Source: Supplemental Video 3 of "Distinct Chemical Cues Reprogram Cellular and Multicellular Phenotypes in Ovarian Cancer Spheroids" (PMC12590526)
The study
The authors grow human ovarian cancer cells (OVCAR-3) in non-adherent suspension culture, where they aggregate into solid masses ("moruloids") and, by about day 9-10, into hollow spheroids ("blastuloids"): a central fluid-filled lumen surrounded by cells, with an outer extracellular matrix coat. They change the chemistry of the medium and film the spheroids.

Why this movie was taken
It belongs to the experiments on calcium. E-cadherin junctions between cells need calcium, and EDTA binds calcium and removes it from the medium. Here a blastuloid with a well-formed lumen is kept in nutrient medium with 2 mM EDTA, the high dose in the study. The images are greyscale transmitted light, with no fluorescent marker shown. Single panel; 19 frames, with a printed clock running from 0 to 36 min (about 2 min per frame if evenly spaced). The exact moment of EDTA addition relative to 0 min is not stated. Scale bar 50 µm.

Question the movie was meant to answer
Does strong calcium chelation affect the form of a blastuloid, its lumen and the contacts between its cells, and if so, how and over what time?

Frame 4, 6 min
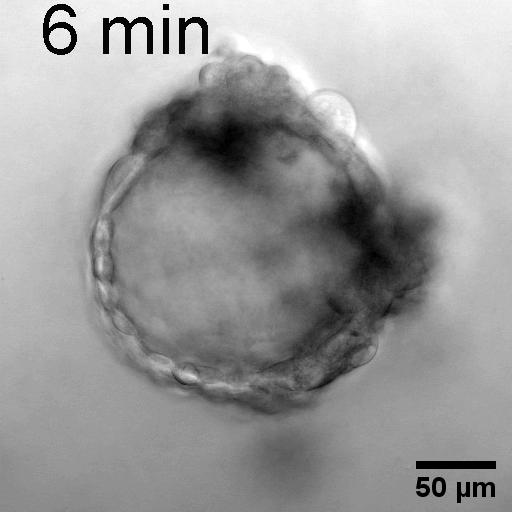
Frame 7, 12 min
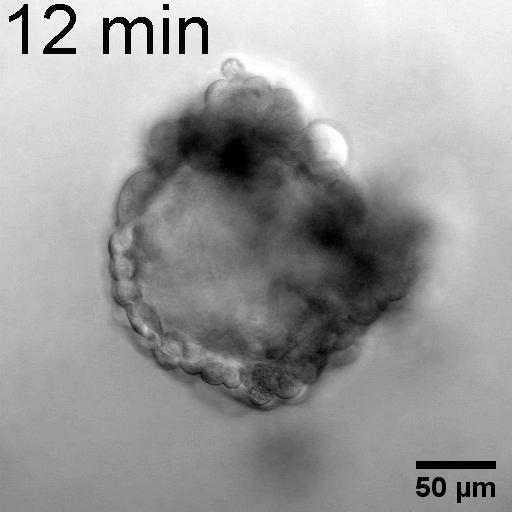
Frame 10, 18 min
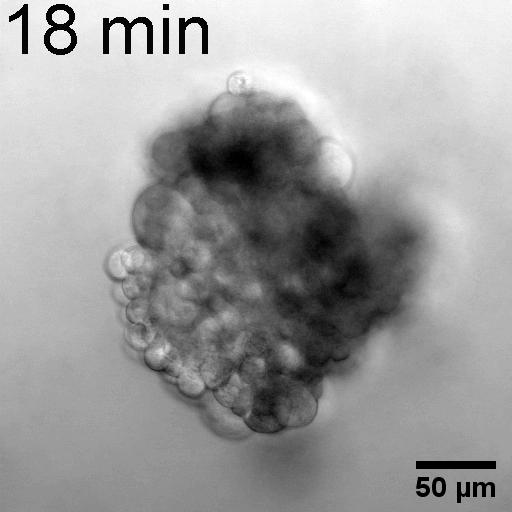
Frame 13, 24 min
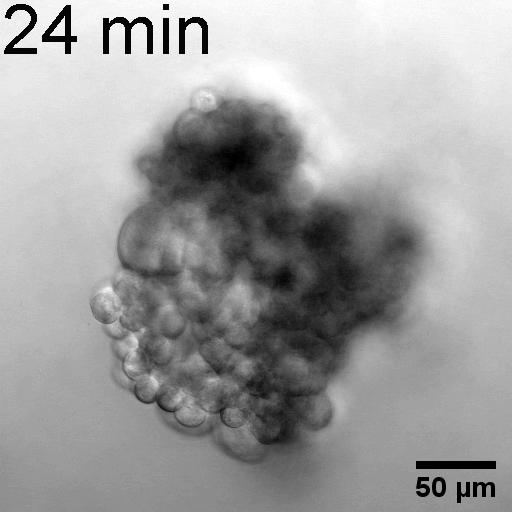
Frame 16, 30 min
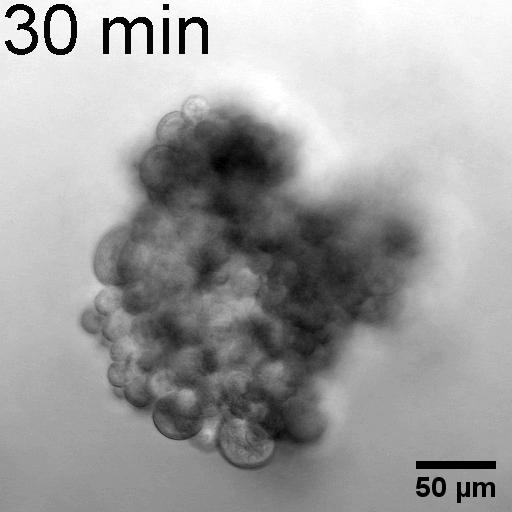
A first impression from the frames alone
Smooth domes swell outward as the lumen loses fluid: possible blisters of displaced luminal fluid. Seen: at 10 min a rounded outline lifts outside the long stretched flank cell, whose bright inner strip is still recognisable. It is a clear dome at 12 min and keeps enlarging to about 40-45 µm by 24 min. A second smooth bulge appears below the lower edge at about 14-18 min. Both arise while the cavity is closing and look more uniform than the small beaded cells. Inference: besides leaking to the medium, some luminal fluid may be forced through loosened junctions and trapped under the matrix coat or between cells, like a hydraulic blister. The notes list trapped fluid as one option but do not link the timing of both domes to the drainage. One very flat cell rounding up, or a large bleb, remains possible.

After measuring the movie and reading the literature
Smooth domes may be large cells rounding up
As one hollow cancer spheroid collapsed after calcium removal, two large smooth domes appeared on its wall; one of the two later came into focus as a grainy, cell-like body and the other was already a flat lens in the wall before collapse, so large cells rounding up fit somewhat better than blisters of escaped fluid, though no marker was present to test either.

The decisive tests (luminal dextran, membrane and nuclear labels, z-stacks) cannot be run here: this is one blastuloid, in one focal plane, without a marker.

The blastuloid wall is made of cells flattened between a fluid-filled cavity and a matrix coat. In 2 mM EDTA the cavity closes between about 10 and 20 min and wall cells bead up. The first reader saw two larger smooth domes and proposed blisters of displaced luminal fluid.

Both domes are real, but the history differs. The upper one is already a lens about 15 µm thick at 0 min and rounds between 10 and 14 min. Its rim curvature then varies between 42 and 51 µm. It has no net rise from 14 to 28 min, yet it does rise from 16 to 24 min (42.4 to 50.8 µm), so some transient enlargement stands. The lower one has a faint outline by 8-10 min, stays blurred to 26 min, then resolves as a discrete body 41-43 µm wide with granular contents and cell-like texture.

Large cells, or tight groups of cells, rounding up fit this best. The direct support is split: cell-like contents in 1 of 2 domes, a pre-existing lens in the other. In Video 1, without EDTA, one GFP-filled patch changes from about 60 x 25 to 43 x 33 µm during spontaneous collapse; its section area ranged from 273 to 371 px, so volume is not settled. The paper reports that squamous wall cells become columnar on collapse.

Several measurements go against this. Taken as deep as it is long, the initial upper lens holds about half the volume of a 40 µm sphere. Forty micrometres is over twice the width of neighbouring beads. Upper texture at 14 min is nearer the lumen's. No nucleus is resolved. A vacuolated cell, bleb or side-cyst is a live rival: Video 2 has one thin-walled, dark-centred E-cadherin ring of 35-39 µm without EDTA, and SI Fig. 5A shows hollow calcein-rimmed bodies after 1 h EDTA. A fluid blister remains possible for the upper dome only.

Fig. 2C shows this movie without comment on the domes. Hydraulic blisters are known in lipid vesicles; I found no report in calcium-chelated spheroids.

Verdict: domes confirmed; onset corrected for both; steady growth not shown; fluid blister not supported. Large cells rounding up about 65%, hollow cell, bleb or side-cyst 20%, fluid blister 12%, focus alone 3%. Cause untested.

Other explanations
(1) Hydraulic blister of luminal fluid, about 12%, for the upper dome only: for - timing with drainage, smooth outline, volume shortfall, curvature rise f9-f13, weak f8 texture; against - lens present before collapse, no net curvature increase f8-f15, still visible at 36 min after the cavity closed; the lower body's granular contents count against it there. Fig. 1I,J shows fluorescein leaving the lumen in spontaneous collapse, which neither proves nor excludes a trapped pocket. (2) Vacuolated or hollow cell, large bleb or small side-cyst, about 20%: for - Video 2, 1 thin-walled E-cadherin-GFP ring with dark interior, 23.9 µm (f11), 27.8 (f13), 35.3 (f15), 36.7 (f17), 34.5 (f19), 39.2 (f20), focus moving; SI Fig. 5A shows several hollow calcein-rimmed bodies after 1 h 2 mM EDTA, not counted; against - granular lower body. (3) Focus or rotation alone, about 3%: contributes to the lower body but does not explain in-focus rounding of the flank lens.

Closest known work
Nearest: PMC12590526 (opened, passages), same system: flat cells thicken on spontaneous collapse and luminal dye is lost. What is left: the two 40 µm domes in this one EDTA movie are not described. PMC10656516 (opened, passages): hydraulic blisters at adhered lipid-vesicle contacts under osmotic stress; same physical idea as the first reader's, but no tissue and no calcium removal. PMC8358442 (opened by word search only; EDTA, EGTA, bleb, calcium, collapse: no match): moruloid-blastuloid transition. PMC11949850 (opened, passages): matrix removal causes lumen loss; no domes in the passages read. PMC10380821 (abstract only): cell lines commonly contain giant polyploid cells; not shown for these spheroids.

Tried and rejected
Outermost-gradient fits locked on the bright halo (upper dome 48-57 µm in f8-f15); replaced by dark-rim fits. Lower-dome fits before f15 unreliable (39-64 µm). Lower texture in f8-f11 includes overlapping cells and is not used; f12-f13 (3.9-4.2) are lower, with blur. Texture depends on focus, so only supportive. Video 2 ring fits at f7 and f9 unusable, so its volume growth is not claimed. My first draft called the upper curvature a plateau and the Video 1 area nearly constant; both were too strong and are corrected. Searches found no matching report.

